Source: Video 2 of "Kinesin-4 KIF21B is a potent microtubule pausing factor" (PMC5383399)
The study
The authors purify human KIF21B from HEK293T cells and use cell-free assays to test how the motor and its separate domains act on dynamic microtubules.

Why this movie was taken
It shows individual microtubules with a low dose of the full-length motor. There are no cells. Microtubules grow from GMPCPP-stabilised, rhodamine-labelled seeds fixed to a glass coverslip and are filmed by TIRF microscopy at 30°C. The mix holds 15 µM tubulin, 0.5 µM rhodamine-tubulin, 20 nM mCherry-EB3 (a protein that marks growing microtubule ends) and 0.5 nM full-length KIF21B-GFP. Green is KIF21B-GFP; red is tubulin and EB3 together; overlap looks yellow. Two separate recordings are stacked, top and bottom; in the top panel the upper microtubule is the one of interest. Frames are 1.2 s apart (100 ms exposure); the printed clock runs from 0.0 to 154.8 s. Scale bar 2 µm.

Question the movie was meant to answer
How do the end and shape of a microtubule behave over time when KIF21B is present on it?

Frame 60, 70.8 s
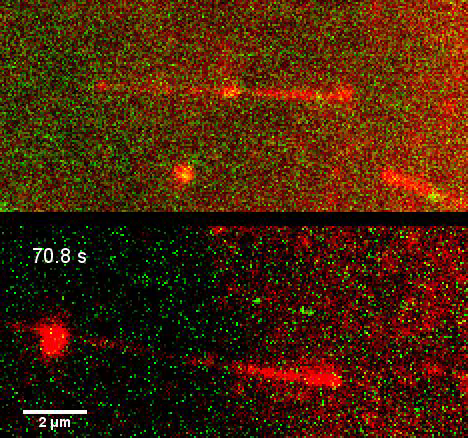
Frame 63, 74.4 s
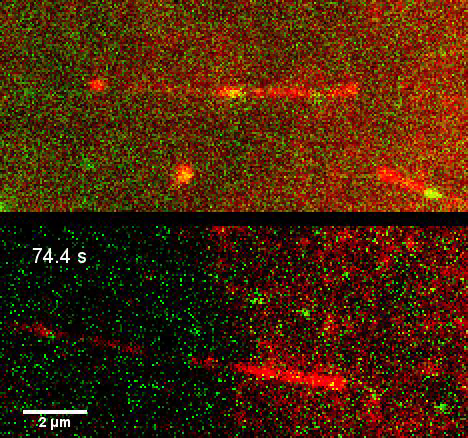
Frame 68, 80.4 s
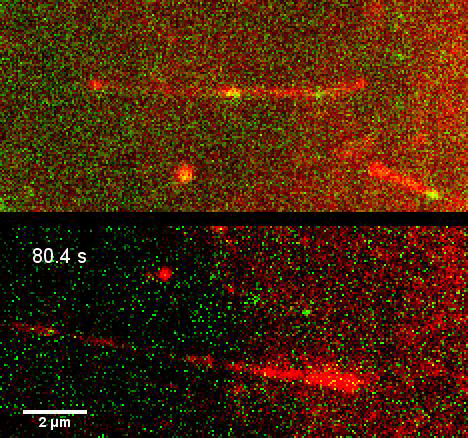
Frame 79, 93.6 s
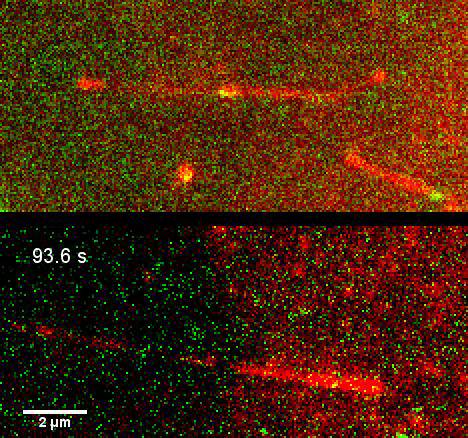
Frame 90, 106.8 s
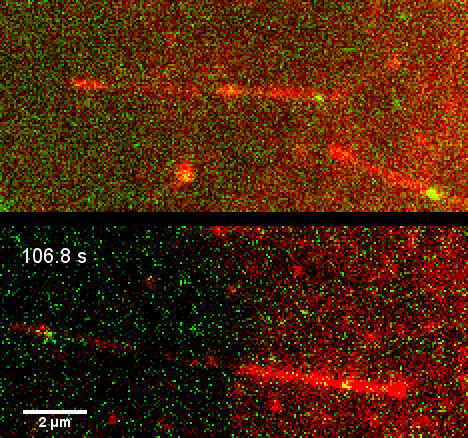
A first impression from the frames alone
The rescue leaves a lasting tubulin/EB3-bright segment while the end grows on. Seen: the lattice here was dim before the catastrophe. After shrinkage stops, a bright patch forms at the stop site and lengthens to roughly 0.8 µm. It then stays in place to the end of the movie. From about 127-132 s a second bright patch, the growing end, lies further out, with dimmer lattice between the two. Known: an ordinary EB3 cap follows the end and fades behind it within seconds, so a mark lasting about 80 s is not a normal comet. Inference: lattice built just after rescue may keep a GTP-like or defective state that holds EB3, may contain unusually labelled tubulin, or may carry an aggregate that landed there and perhaps caused the rescue. The notes treated this patch simply as a regrowing end.

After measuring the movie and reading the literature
Bright mark after rescue is probably fresh label
In one event, a microtubule's minus end stopped shrinking and regrew with a bright block about 0.8 µm long that stayed put; fresh, unevenly labelled tubulin next to faded old lattice is the likeliest cause, though lasting EB3 binding was not directly tested.

The mark is there, once. The left, probably minus, end of the upper microtubule lost about 3 µm within seconds, stopped about 4 µm from the seed near frame 58, and regrew. That spot read 34.5 above background before and 112.8 afterwards. The block is about 0.8 µm long, its seed-side edge hardly moves, and it lasts to the end of the movie while the tip grows on, leaving a dim gap and a second bright stretch. So it is not a comet. No motor sits there.

What it is made of is untested. Tubulin and EB3 share the red channel, and the block cannot be bleached after the fact. My reading, about 65%, is freshly built, unevenly labelled tubulin beside old, bleached lattice. The regrown stretch averages 77-79, like fresh plus-end lattice, while old minus-side lattice averages 26-28. Of three regrowths in this field, only this one replaced dim lattice and only this one brightened; the other two came back at 0.93 and 54 against 51. The old lattice dims towards its oldest part at about the rate its fading and the growth speed predict. In Video 1 lattice fades from 60-66 to 37-45 in four minutes, and the paper's longer kymograph of that recording shows regrown lattice brighter, by eye, than the old lattice next to it. Kymographs captioned without EB3 show the same, with fixed stripes.

Several measurements speak against this or weaken it. Earlier light exposure is not documented. The fading match between block and seed depends on the time window, and both are partly saturated. Noise cannot tell exchange from fixed label, since even a moving comet is barely noisier. Block-to-gap contrast exceeds what random labelling usually gives, and fresh plus-end lattice is far more even (CV 0.13 against 0.36). The second microtubule's step is only 1.20-fold after position correction.

An incorporated labelled oligomer (about 17%) would explain the contrast best, though no landing was seen. Lasting EB3 binding is about 12%: EB1 islands on wild-type repair sites last about a second, against over 80 s here, and the other regrowths left none. A fixed light pattern fails because old and new profiles are uncorrelated (0.06).

The paper crops this end from its kymograph. Nothing about rescue in general follows from one event. Separate EB3 and tubulin colours, or omitting EB3, would settle it.

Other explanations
1. Labelled oligomer, aggregate or short seed added to the end, about 17%. For: peak equals the 12%-labelled seed (133 against 135); contrast above simulation; a diffuse red object below the end at frame 57. Against: brightness ramps over about 5 s and the block then lengthens; no landing seen. Axis and width match the microtubule, which annealing would also give.
2. Lasting EB3 binding to GTP-like or defective lattice, about 12%. For: fresh lattice at a rescue; red includes mCherry-EB3; core falls from 137 to about 100. Against: block lasts over 80 s while EB1 islands on wild-type repair sites last about 1 s; two other regrowths left none; EB3-only kymographs of the paper show comets and dim lattice with no such lasting block by eye. Not excluded: fade and noise tests lack power.
3. Ordinary comet: excluded for the block, which stays while the end moves on. May add to the first flash.
4. Fixed illumination pattern or height, under 5%. Old and new profiles at the same x correlate 0.06; height would need implausible bending (inference). The same correlation on the second microtubule is uninformative (0.60, empty-track control 0.60).
5. KIF21B at the site, under 2%: no green.

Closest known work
Nearest opened: PMC13229199 (passages), EB1 islands where GTP-tubulin repairs spastin damage, promoting rescue. Same: a lattice mark tied to rescue. Differs: EB1 imaged alone, median about 1 s with wild-type tubulin, made by spastin.
PMC3260198 (passages): GMPCPP islands cause rescue; made beforehand, whereas this block forms after rescue.
PMC7280784 (passages): photodamaged lattice regains rhodamine-tubulin; same fresh-on-bleached contrast, different cause.
PMC2584370 (opening only): tubulin oligomers may add to microtubules; a possible source of uneven label.
Left as new: nothing established. A single uneven bright block after a minus-end rescue is the only unreported item.

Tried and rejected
Noise as evidence against EB3 exchange: withdrawn, a moving comet is scarcely noisier. Fading match: kept only as weak, since it depends on window and saturation. The raw 1.5-1.6-fold step on the second microtubule: mostly positional, 1.20 after correction. Half-maximum tip fit fails in the dim gap; replaced by a low-threshold edge. Lower-panel kymograph too noisy. Seed-to-old-lattice ratio 4:1 as a label ratio: dropped, because the seed is saturated. No aggregate landing seen frame by frame. First script failed on an import.

